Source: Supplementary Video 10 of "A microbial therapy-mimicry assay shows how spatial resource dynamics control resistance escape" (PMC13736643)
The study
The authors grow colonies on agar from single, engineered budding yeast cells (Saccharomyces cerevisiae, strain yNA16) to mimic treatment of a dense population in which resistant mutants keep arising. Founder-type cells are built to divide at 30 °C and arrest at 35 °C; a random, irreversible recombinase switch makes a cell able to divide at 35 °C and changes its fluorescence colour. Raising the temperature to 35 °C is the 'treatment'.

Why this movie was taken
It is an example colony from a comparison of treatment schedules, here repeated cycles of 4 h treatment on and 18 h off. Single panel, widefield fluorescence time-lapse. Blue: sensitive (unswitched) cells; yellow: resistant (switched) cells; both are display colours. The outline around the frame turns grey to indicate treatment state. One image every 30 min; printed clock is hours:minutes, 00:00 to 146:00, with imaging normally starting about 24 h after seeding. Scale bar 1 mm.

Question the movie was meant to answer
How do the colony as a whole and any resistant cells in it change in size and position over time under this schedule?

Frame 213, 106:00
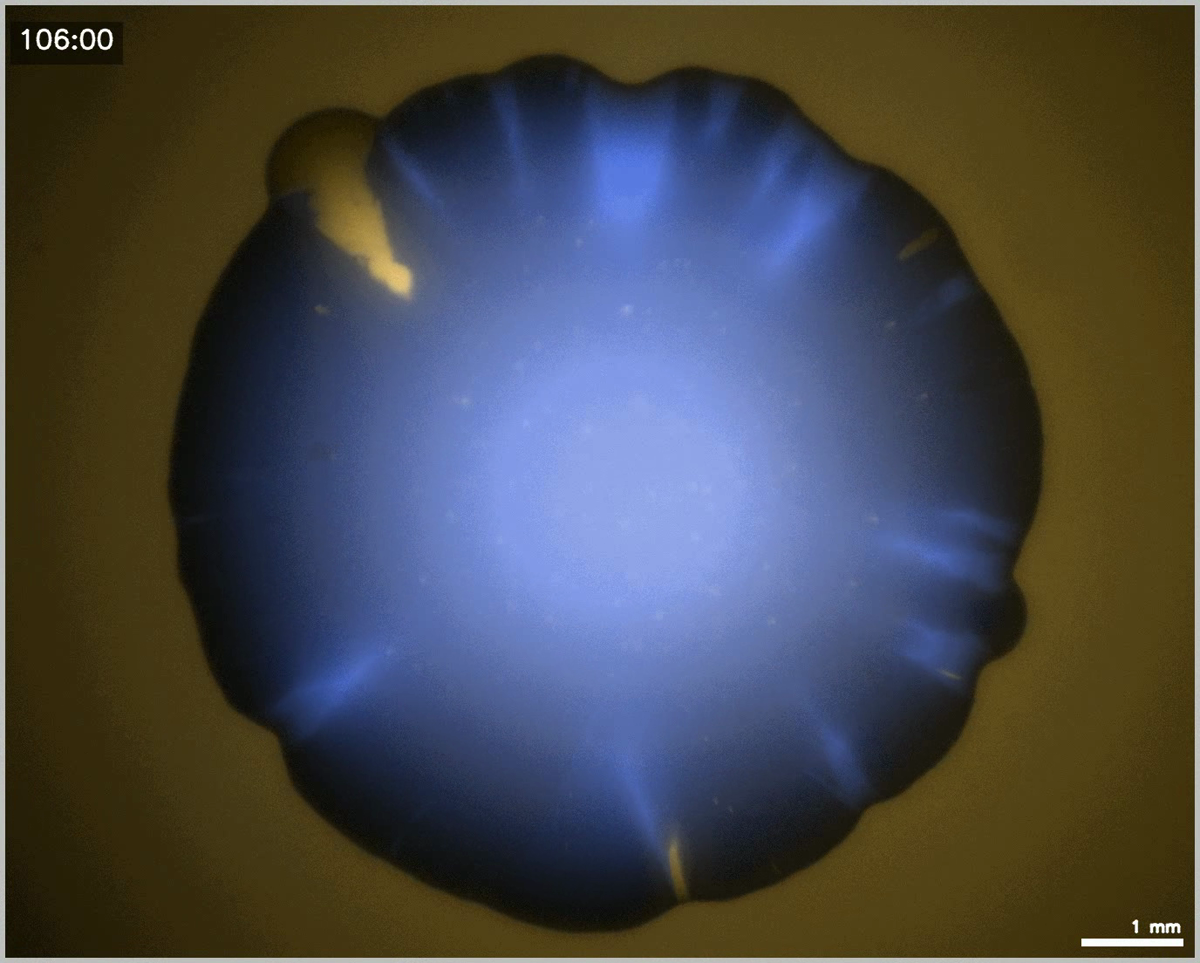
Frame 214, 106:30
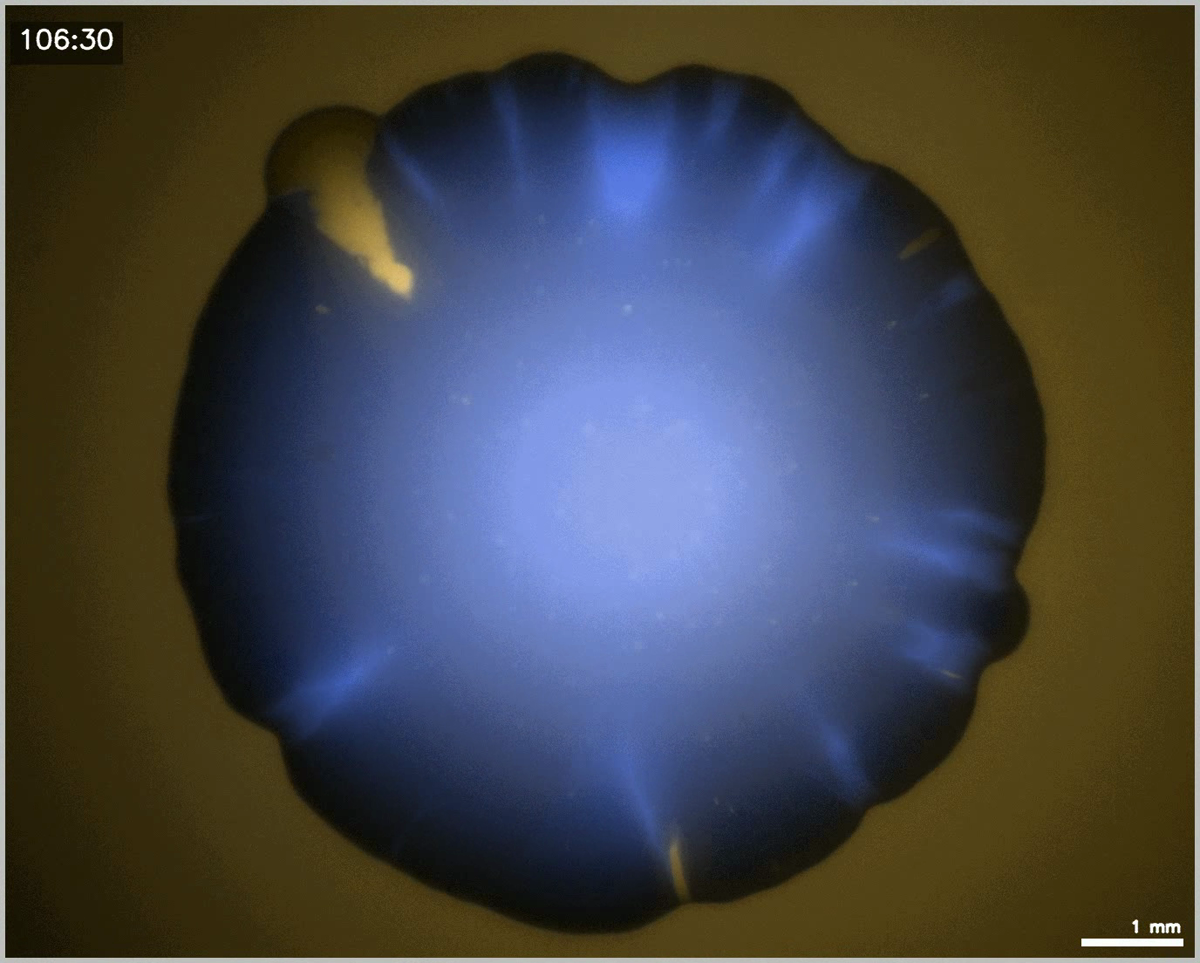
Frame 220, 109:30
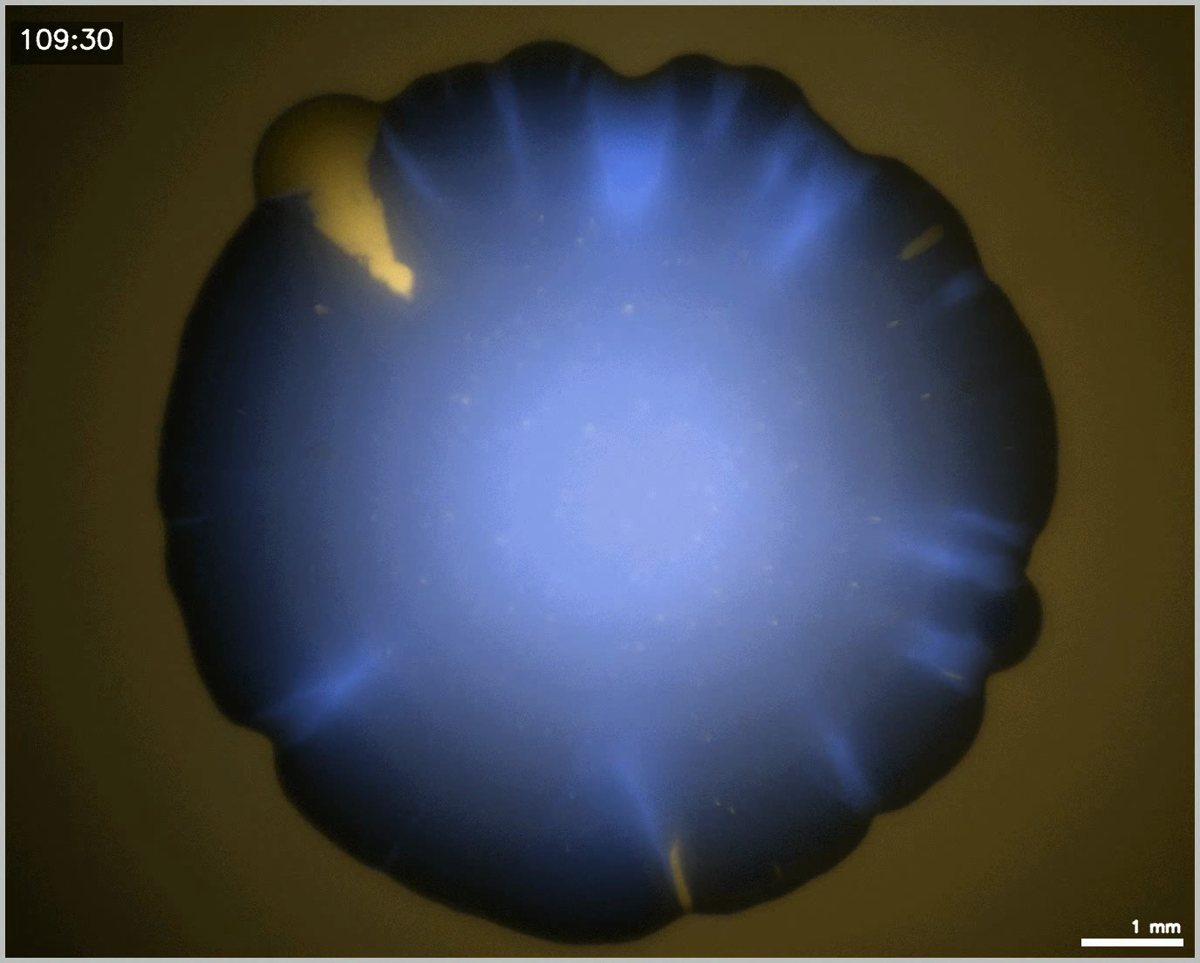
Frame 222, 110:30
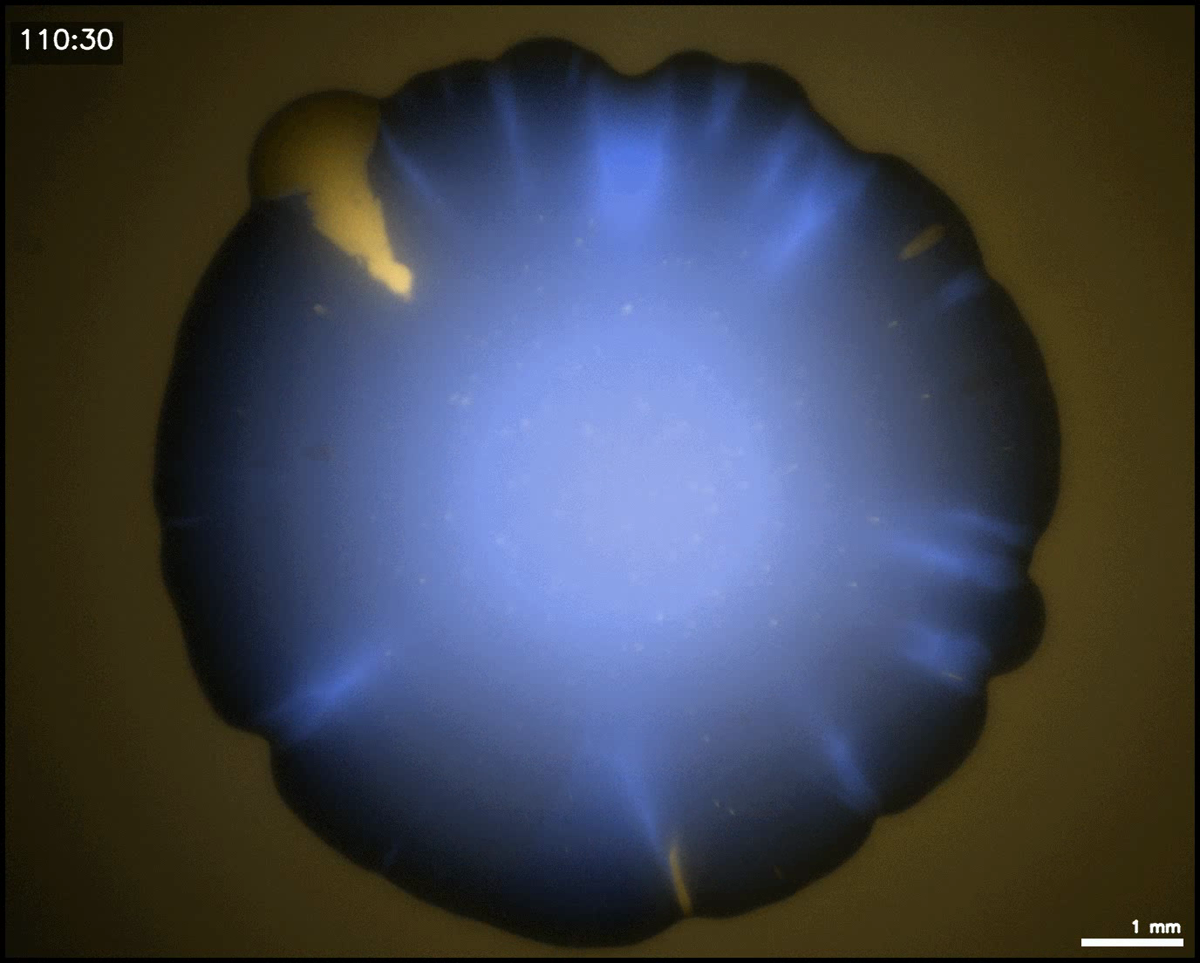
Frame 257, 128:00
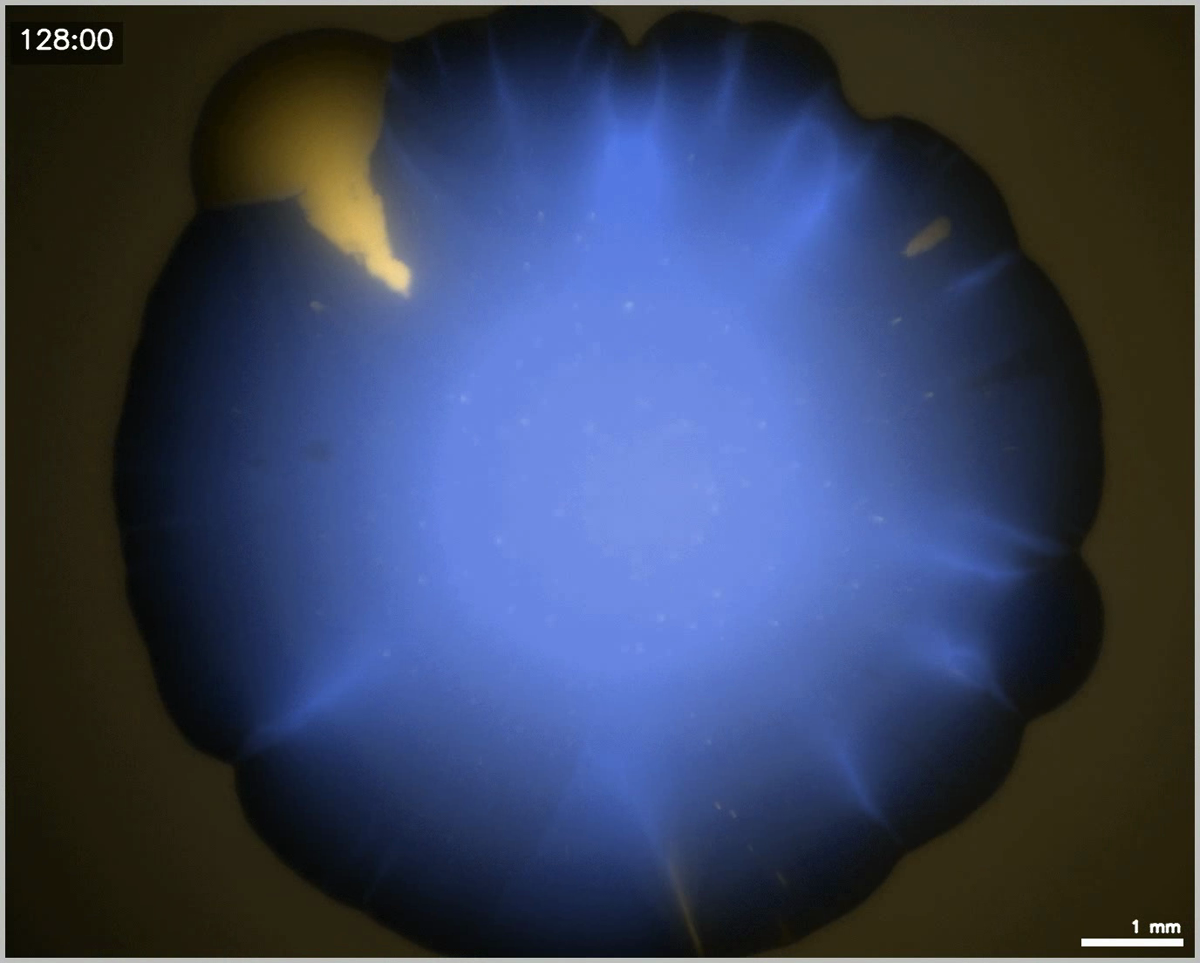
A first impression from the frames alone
A lobe with the sensitive reporter outgrows its neighbours like a resistant clone. Seen: from about 92:00 a knob emerges, broadens from about 1.0 mm (106:00) to 1.8 mm (128:00), and fills in with the sensitive reporter and no visible switched reporter. It gains mainly during lags. Inference: unplanned evolution of treatment tolerance, such as a mutation in the temperature-dependent module that arrests less or recovers faster. Alternatives are a generally faster grower, or a switch that changed division but failed to exchange the reporter. Such a lineage would be invisible to colour-based counting of resistance.

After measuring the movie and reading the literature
A treatment-shrugging yeast bulge without the resistance colour
In one of six filmed yeast colonies, a single bulge that kept the treatment-sensitive colour slowed much less than its neighbours after each of the last three heat pulses, so a count of resistance by colour would probably miss it; why it did so is untested.

What is not tested comes first: no cell from the knob was picked, regrown, sequenced or held at 35 C, and none of this can be done from a movie. The figure panel of this colony (Fig. 5g,h) could not be viewed.

Founder cells should slow after each 35 C pulse and recover hours later; cells that flip a switch turn yellow and should not. I asked whether the blue knob on the right flank follows the founder rule.

The knob is real. It was traced with the whole rim, and drift was at most 1.5 px. Up to the third pulse its sector behaves like founder rim: 17.4 um/h in the 9 h after the pulse, against 17.8-18.6 in its neighbours. After the next three pulses it runs at 28.7, 32.9 and 31.9 against 21-22, faster in 3 of 3 lags than all three unswitched reference sectors. The yellow clone gives 41.5, 36.9 and 32.0, so the knob is near it in 2 of 3. During pulses the difference is small, from slightly slower to 6-10% faster. The knob also leads in the hours before the next pulse, so its gain is mainly, not only, in the lag. It still slows (lag/pulse ratio 0.74-0.82), and founder sectors themselves rise to 0.62. This is reduced slowing, not proven resistance.

The knob keeps the founder colour. At equal radius and time it is at least as blue as plain rim, and at matched blue its red is no higher. Against this, its outer part is dimmer in blue at equal depth, and some blue is scatter. Very weak yellow cannot be excluded.

There was no clear repeat in 5 other experimental movies, four of them checked by eye only. In the one traced, several blue sectors show smaller lag excesses without a knob, which leaves a local-growth explanation some weight. One dome in Supplementary Video 1 carries both colours.

The construct offers a route: colour needs Cre, thermoresistance needs loss of an insert at CDC26. Loss without Cre, or a suppressor, would make a blue tolerant cell. This is inference, and it covers one knob in one colony.

The text, supplement and review passages read do not mention it. The nearest paper opened, PMC9789051, tracks coloured rescue domes. Revertants of temperature-sensitive mutants are a known kind (abstracts only). What is new is one live case that colour counting would probably miss. Picking, growth tests and sequencing of CDC26, loxP and HIS3-GFP would decide.

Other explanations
General faster grower: about 8%. It predicts a constant ratio; the ratio is about 1.3-1.5 in the three lags and 0.9-1.1 in pulses. The 6-10% edge in the last two pulses leaves a small general advantage possible.
Better-fed protrusion or geometry as sole cause: about 9%. Neighbouring rounded sectors keep the founder rhythm; partial excess in blue MOESM14 sectors is for this rival.
Switched clone with dim or failed yellow: about 5%. Dim domes in MOESM4, 14 and 15 take many hours to show, but the knob was followed over 50 h with red not above rim at matched blue, and Cre excision should remove the RFP it keeps. Very weak GFP is not excluded in a display-adjusted movie.
Switched cells hidden under a blue layer: about 2%.
Tracking, drift or display artefact: about 1%.
Descendant of the nearby yellow streak: streak at about 25 degrees, knob at 19; not supported but not excluded by lineage tracing.

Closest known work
Nearest opened: PMC9789051 (keyword passages), a colour-coupled synthetic-mutation yeast colony assay in which compensated lineages seed growth domes. Same: live tracking of domes after treatment. Different: its events are the coloured ones and the drug is chemical. PMC13736643 (source, opened): same assay, founder lag and coloured domes. Abstracts only, not opened: PMC4319823 and PMC5844291, spontaneous revertants of temperature-sensitive fission-yeast mutants; PMC7263696, spontaneous direct-repeat recombination in S. cerevisiae; PMC1847674, cdc26 rescue in yeast. Left as new: one live record of a founder-coloured sector losing post-pulse slowing within a colour-reported resistance assay.

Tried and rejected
Outward continuation of the yellow streak: offset by about 6 degrees (the streak detector mixes in other features after frame 155, so only early frames count). Blue as scatter only: yellow clone 31, rim 44, knob 53 at equal radius and frame; scatter contributes but does not supply all. Colour at matched depth was confounded by rim slope, so fixed-position and matched-blue comparisons were used; the matched-depth result (knob dimmer) is reported. MOESM14 speed map for equivalent blue domes: no clear one, but several smaller blue excesses; a bright-blue wedge at 57 degrees has a damped rhythm because it is slow in pulses too. In the main movie, other angles over 1.25 times median are the yellow clone, brief notch cusps (141, 303-307) and the off-frame top (272-278).

